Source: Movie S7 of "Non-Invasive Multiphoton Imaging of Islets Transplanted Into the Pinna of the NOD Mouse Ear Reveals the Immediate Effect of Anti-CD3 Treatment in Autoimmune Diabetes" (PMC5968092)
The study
The authors graft pancreatic islets into the ear pinna of mice so that immune cells entering the islets can be filmed through the skin of a living, anaesthetised animal, and use this to study an antibody treatment for autoimmune diabetes.

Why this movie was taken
Islets from a NOD-scid mouse were grafted into the pinna of a NOD-hCD2-GFP recipient. On day 7 the same graft area was filmed before injection, after isotype control antibody, and after 20 µg i.v. of aglycosyl (non-Fc receptor binding) anti-CD3. This is the anti-CD3 part; filming began no more than 5 min after injection. T cells are green (GFP), blood vessels red (Q-dots), collagen blue (second harmonic signal; cyan here). Single panel, with coloured track lines and a time colour bar overlaid. The clock runs 0:00 to 29:30 min, about 30 s per frame. Scale bar 50 µm. The text links the movie to Figure 3, its legend to Figure S1.

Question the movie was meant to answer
How do T cells in and around the graft behave in the first half hour after anti-CD3 injection?

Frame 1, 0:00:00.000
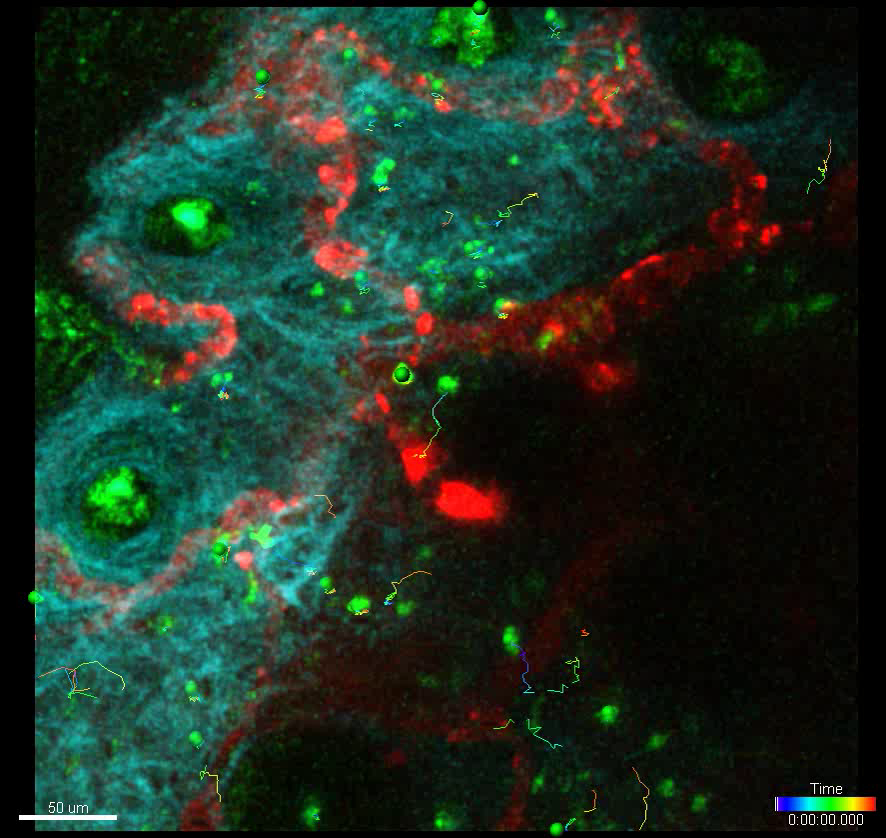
This is living ear skin carrying grafted islets, seven days after transplant. The islets came from a NOD-scid donor, which lacks mature T and B cells, so the GFP-bright cells are the recipient's T cells. They arrive through vessels, here filled with Q-dots, cross the wall and crawl through tissue by extending a leading edge, often along collagen. Stops normally mark contacts, including T cell receptor engagement by antigen. Anti-CD3 binds the receptor complex directly; without Fc receptor binding it is poorly cross-linked and should signal weakly. In other work, a soluble low-Fc-binding anti-CD3 failed to drive the spleen cell proliferation its parent antibody caused [PMC2646398]. The question is whether that is enough to change crawling.

At time zero, minutes after injection, T cells are scattered through the collagen-rich dermis, beside vessels and in the collagen-poor zones. Those zones may include islet tissue, but nothing labels islets here. Some T cells are compact and a few elongated; the smooth, shaded spheres are tracking markers lying over cells. The large glowing cores ringed by collagen are probably autofluorescent hair follicles. The intense Q-dot patches are probably vessel segments holding pooled tracer, because before injection the same patches formed hollow loops continuous with vessels.

The tracks are drawn in advance: many are tight coils, suggesting cells that hold position, while a few run tens of micrometres. Antibody need not be the cause: in the recordings of this field before injection and after isotype antibody, many of the same T cells already hold these places.

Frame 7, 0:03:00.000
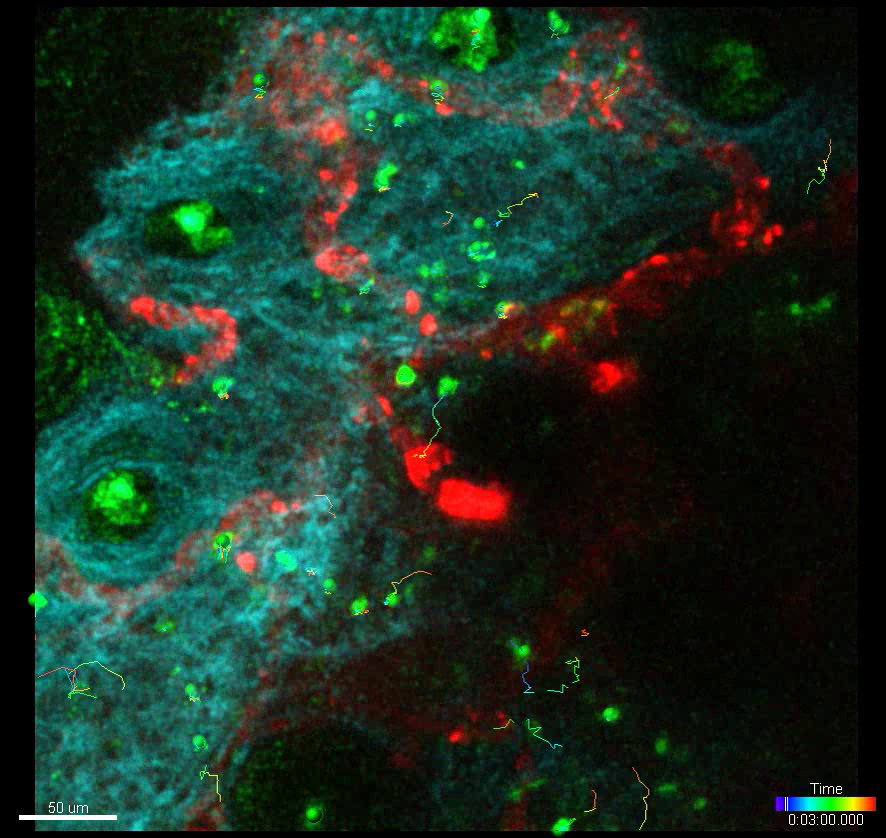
A minority of T cells are still crawling while most hold their position, so receptor binding has not halted the whole population. Beside the vessel bend at the dermal margin, a branched T cell travels about 16 µm through the collagen, about 5 µm/min. It drags a pointed tail partway, then ends more compact while still in motion. That suggests it probably pulled its protrusions in behind an advancing body. Two cells in the collagen-poor zone shift roughly 7-8 µm, one of them toward the collagen edge, whereas their neighbours barely move, so tissue drift alone cannot explain it.

An elongated T cell below the branched one fades out, but the collagen texture changes as well, so it may have left the imaged depth rather than migrated away. The intense Q-dot patches stay put, as expected of tracer pooled in fixed vessel segments.

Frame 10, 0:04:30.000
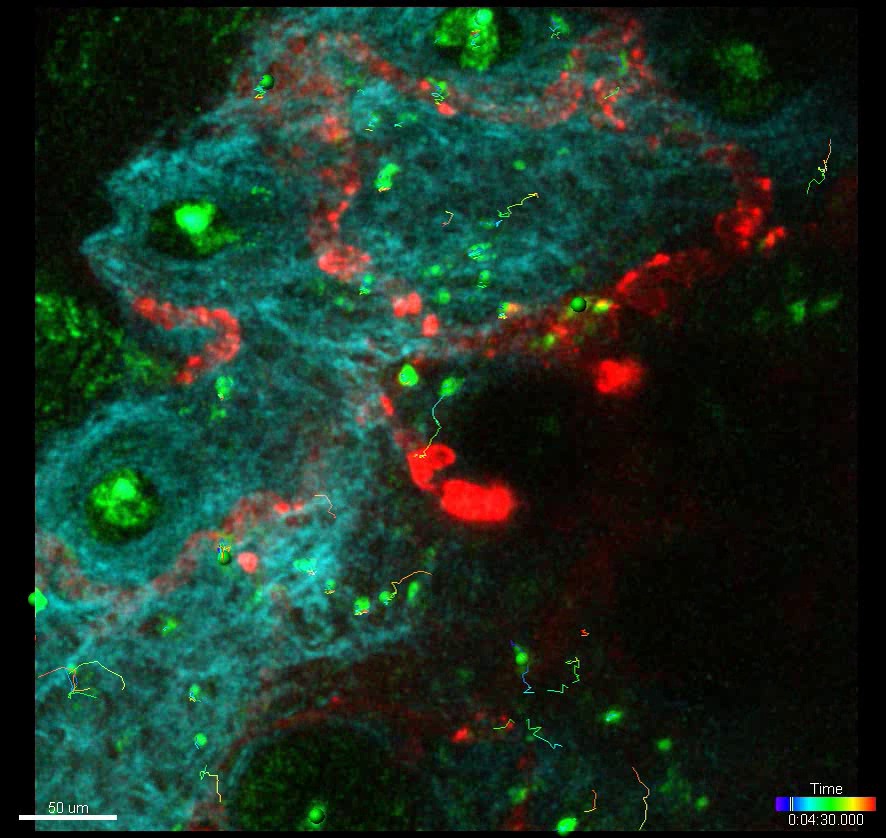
Most T cells remain held in place, while the few that were crawling carry on, so this interval shows confinement rather than a new wave of arrest. The branched T cell that left the vessel bend is still under way, covering about 8 µm more through the collagen at some 5 µm/min, now as a small compact body. One in the collagen-poor zone creeps a further 3-4 µm.

The T cell inside the vessel loop stays elongated without advancing, and the bright cell at the vessel junction keeps a teardrop shape while its body stays put. Adhesion or surrounding matrix may prevent net movement; receptor signalling could contribute, though ordinary contacts would look the same.

The elongated T cell beside the lower dermal vessel bend only appears to shift: its tracking marker hops about 9 µm along a GFP-bright body that stays in place, so this is not a step taken by the cell.

The shared displacement of collagen and vessels is tissue drift. Changed vessel detail also suggests a depth shift, so cells brightening or fading need not be arriving or leaving.

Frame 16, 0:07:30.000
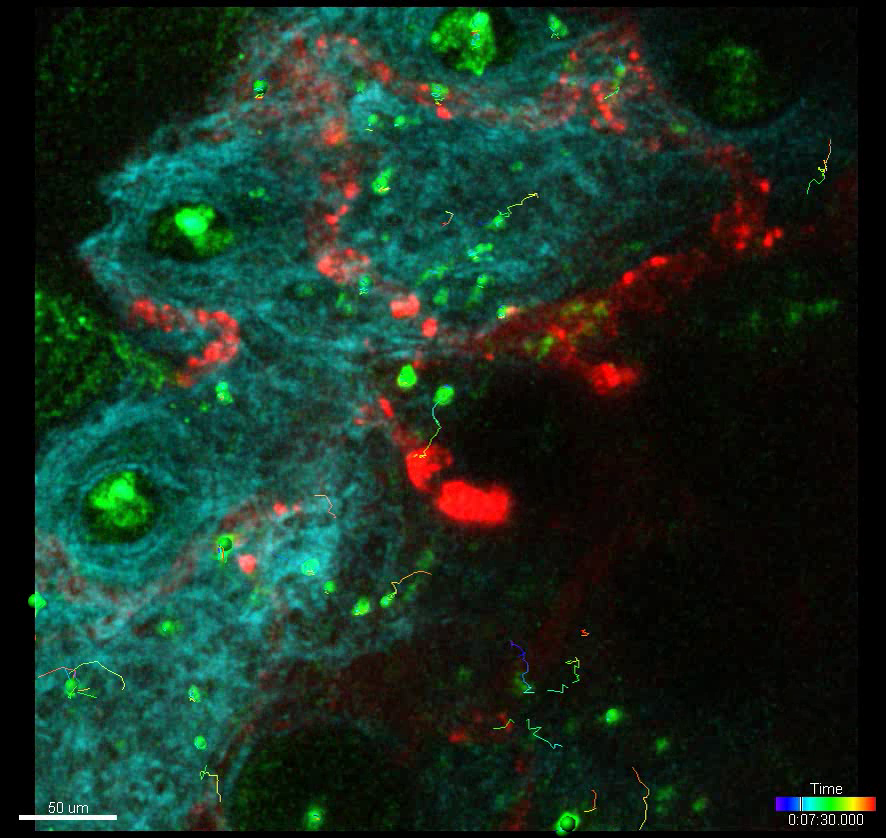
Directed crawling continues in a small subset of T cells while most stay confined, so seven and a half minutes into the recording anti-CD3 has not imposed a uniform arrest. The clearest example is a compact T cell in the lower collagen-poor zone: it barely moves for the first minute, then shifts in uneven steps, for a total of roughly 13 µm. Nearby landmarks drift only 1-2 µm, so the cell is migrating, with the stop-and-go pattern known for T cells in tissue. It dims at the end, perhaps slipping partly out of the imaged depth.

The T cell below the vessel junction, stationary until now, draws in its protrusions and starts to move: from about 6:00 its rounder body advances roughly 5 µm toward the nearer Q-dot patch. It has probably repolarised and begun to crawl. The reverse happens to the formerly branched T cell in the collagen, which stops by about 5:30, so starts and stops are set cell by cell.

An elongated T cell at the collagen edge fades while several dermal cells sharpen. The collagen strands and Q-dot patches change in the same minutes, so a depth shift explains this better than cell loss or recruitment.

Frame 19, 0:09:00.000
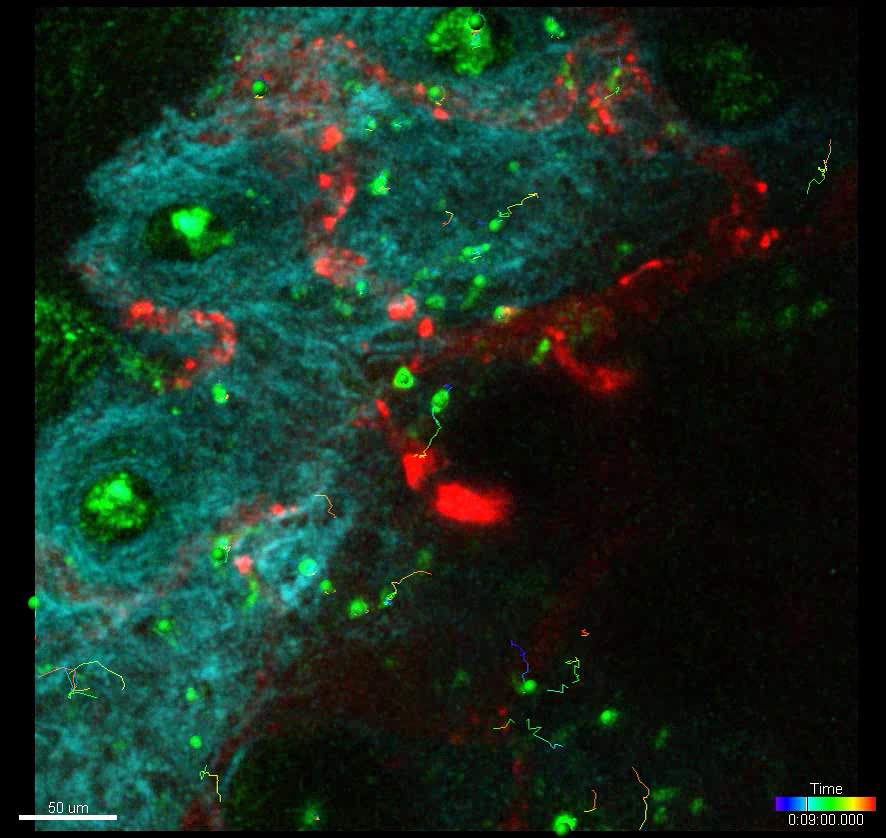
Most T cells still hold their ground nine minutes into the recording. The T cell beside the lower dermal vessel shows how a held cell can stay stretched: its GFP-bright body spans about 20 µm, with a thin process reaching along the vessel, and stays there while the tracking marker hops from one end to the other. It is probably anchored along the vessel wall, or is two overlapping cells.

The T cell below the vessel junction goes from round to irregular and advances only 2-3 µm, still heading for the nearer Q-dot patch. On the far side of the small Q-dot patch beside the vessel, an elongated cell brightens from a faint smear where one faded in the first three minutes, so the same cell has probably come back into depth. In the lower collagen-poor zone, the crawler that dimmed earlier brightens again with little displacement, so its dimming was not a lasting exit.

At 9:00 a thin Q-dot-filled branch joins a distant patch to the main vessel, which supports reading that patch as blood pooled in a vessel.

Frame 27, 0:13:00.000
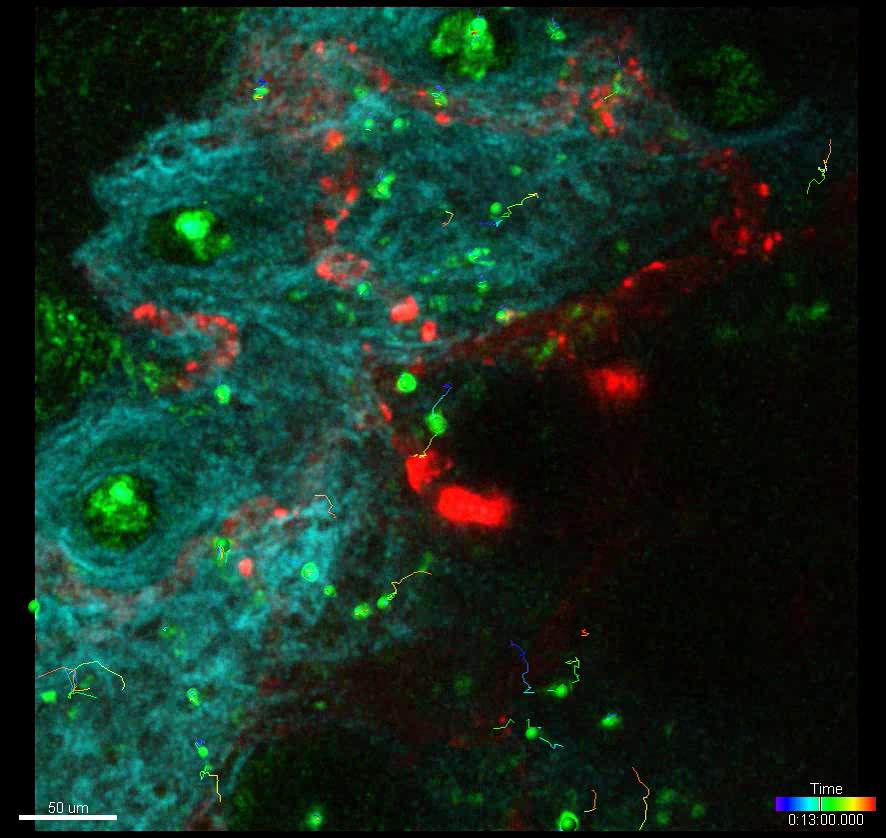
Confinement is not permanent for every cell, because the T cell below the vessel junction now converts its reshaping into a steady crawl. It travels roughly 11-12 µm toward the nearer Q-dot patch, about 3 µm/min. Its irregular body becomes compact again, probably as the rear catches up with the front. The round T cell at the junction shifts only as much as the tissue, so these neighbours behave differently despite presumably similar antibody exposure.

In the lower collagen-poor zone, a T cell detected by 9:30 moves about 16 µm, over 4 µm/min, past a neighbour that holds still. The earlier crawler nearby turns and covers about 17 µm; although it dims around 10:30, it can be followed throughout, so this is one cell. In the lower dermis, a T cell that had held since the start stretches out to about 16 µm by 12:00, extending its front while its rear stays anchored.

The branch to the distant Q-dot patch fills brightly at 10:30 and is empty half a minute later, and the vessel above the nearer patch does the same at 12:30. Collagen and neighbouring cells stay unchanged, so brief pulses of blood flow explain this better than depth.

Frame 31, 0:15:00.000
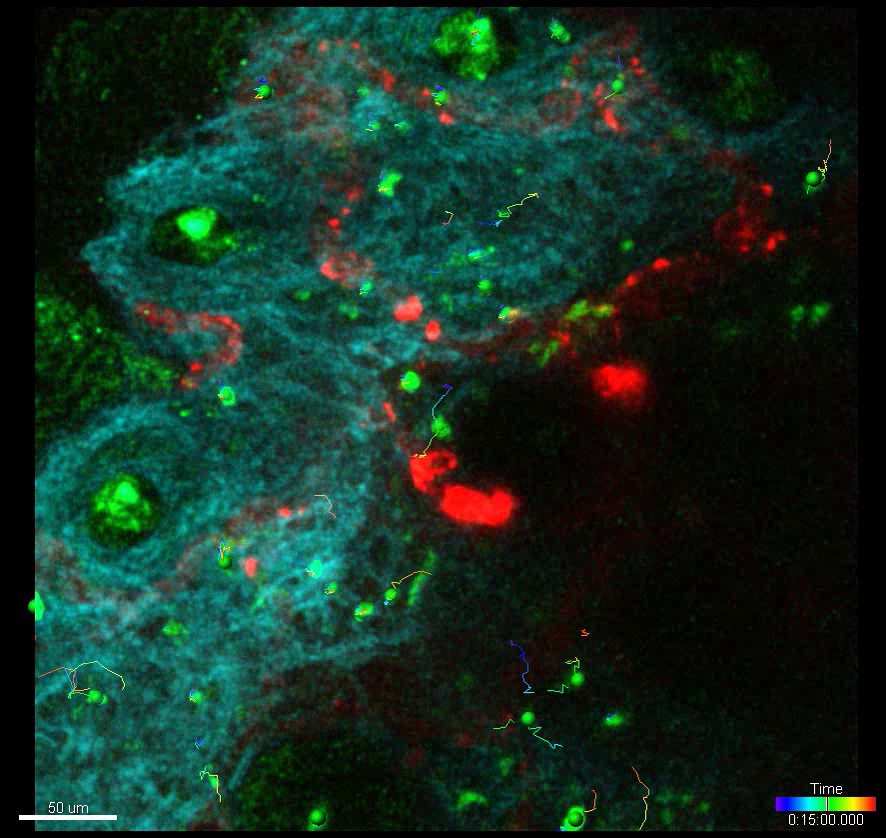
Crawling is intermittent: a T cell that was advancing can pause while others travel. The cell below the vessel junction, which had been moving steadily, now advances only about 2 µm after allowing for tissue drift. A reversible stall fits normal stop-and-go migration; a contact or receptor signal could also cause it.

In the lower collagen-poor zone, two T cells each move about 8 µm in diverging directions while their neighbour holds still. This argues against a shared pull, such as one dominant chemokine gradient, though two cells cannot rule it out. The T cell stretched out in the lower dermis releases its rear, and its whole body ends nearly 20 µm from where it had held until about 11:30. That is amoeboid crawling started from a long hold, well after the antibody was given.

An elongated T cell sharpens at the collagen edge, close to where one was in focus ten minutes earlier; the tissue has since rocked slowly to one side and back, so it has probably returned to the imaged depth. Another appears outside the far vessel by 14:30. With no visible path of approach, it need not be newly recruited.

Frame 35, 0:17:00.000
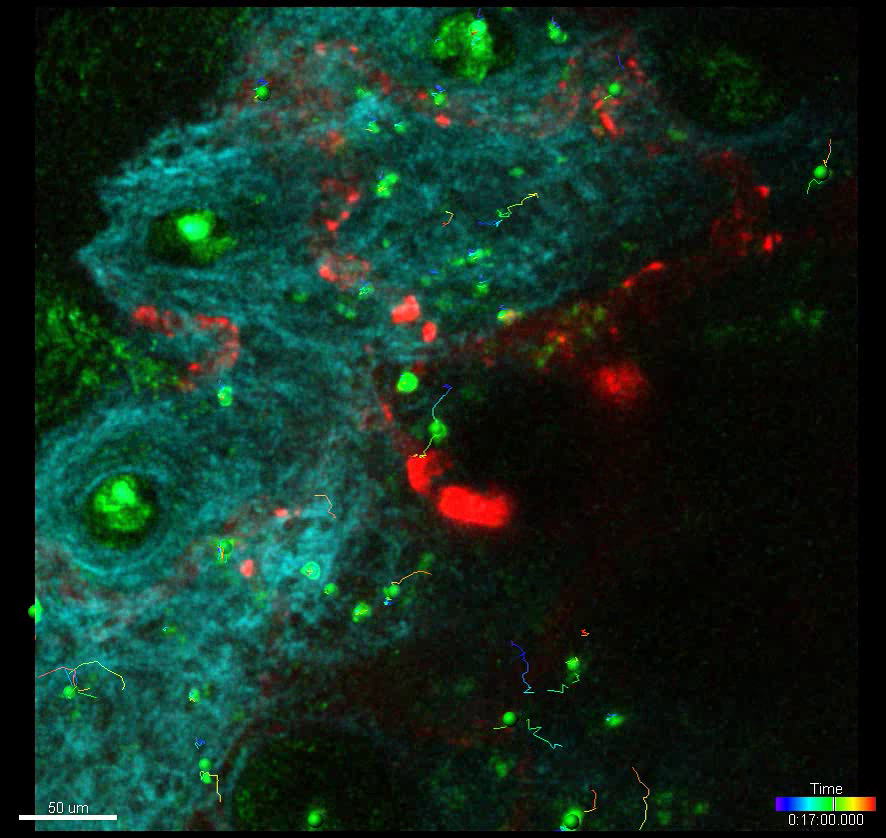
Directed crawling and confinement still coexist at 17 minutes, with no sign of a population-wide stop. In the lower collagen-poor zone, both diverging T cells keep their headings and cover about 8 µm each, near 4 µm/min, while their neighbour stays put. Such persistence suggests each keeps a stable leading edge. The T cell outside the far vessel crawls 6-7 µm, so it is motile, however it entered view. In the far lower dermis a tracking marker also shifts 10-12 µm, but the GFP beneath it is too faint to show that one cell made the move.

The T cell beside the lower dermal vessel keeps its stretched body in place; the apparent return of 7-8 µm is its marker moving back along that body. It is held rather than patrolling. The cell below the vessel junction moves little beyond the tissue drift, extending its pause.

The elongated T cell at the collagen edge fades as a distant Q-dot patch blurs, so a depth shift probably explains its loss. Ongoing motility by itself cannot exclude partial slowing by anti-CD3.

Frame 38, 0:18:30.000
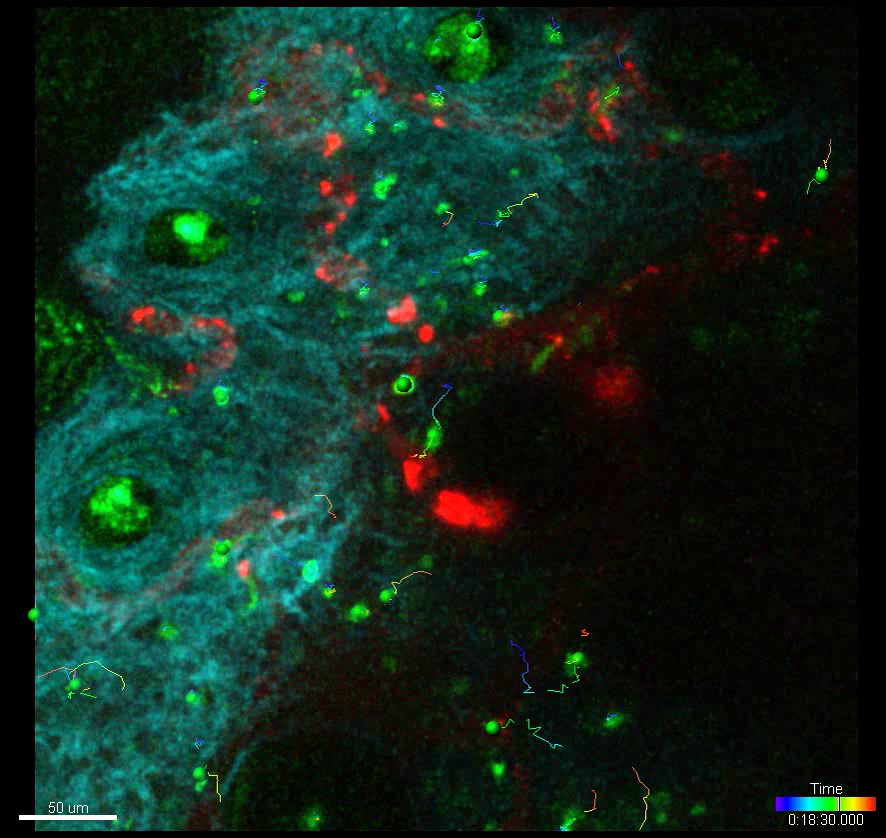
The T cell below the vessel junction is probably polarising again, which would make its arrest reversible. By 18:00 it has lengthened toward the nearby Q-dot patch, and its body has advanced about 5 µm beyond tissue drift. The T cell at the junction moves only with the tissue.

In the lower collagen-poor zone, one of the diverging T cells crawls another 8 µm, while the other keeps its heading but covers only about 4 µm; their neighbour still holds. The T cell outside the far vessel now stalls. Cells are thus speeding up and slowing down independently, unlike a synchronous antibody-induced stop.

A slender GFP-bright cell or process sharpens beneath the lower dermal vessel by 17:30, exactly where one faded in the first three minutes and brightened again near 9:00. The tissue rocks back and forth in depth about every ten minutes, so this is probably one stationary cell passing in and out of view, not a new arrival. An elongated T cell also sharpens along the vessel leading from the junction; with collagen fibres changing focus too, its shape suggests a polarised cell, not proven recruitment.

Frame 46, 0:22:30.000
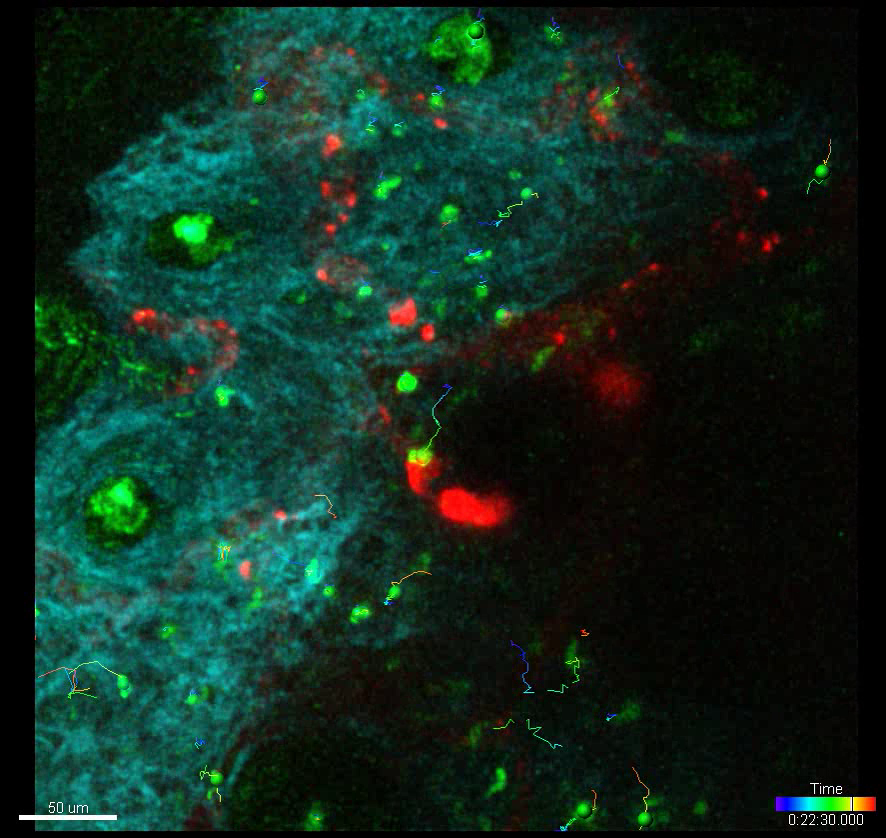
Crawling has resumed fully in the T cell below the vessel junction, confirming that its arrest was reversible even with anti-CD3 on board. It covers roughly 11-12 µm beyond tissue drift, mostly before 21:00, then stays against the Q-dot patch, where the signals overlap. The patch filled from the vessel above it at 12:30, so the T cell has probably reached a vessel segment holding pooled blood, and may be adhering to its wall; mere overlap in depth is possible. The junction cell still only drifts.

Elsewhere, a T cell in the upper dermis advances about 16 µm at 4-5 µm/min, so dense collagen and antibody together still permit amoeboid crawling. A tracking marker in the far lower dermis traces a curved path of about 25-30 µm, but it hides nearly all GFP, so I cannot confirm that one cell made it.

The two diverging T cells change: one stalls and later blurs, while the other fades early. The slender process beneath the lower dermal vessel fades and returns as the collagen texture changes, supporting a depth shift. Most T cells remain confined, and different individuals now do the crawling, with no collective stop.

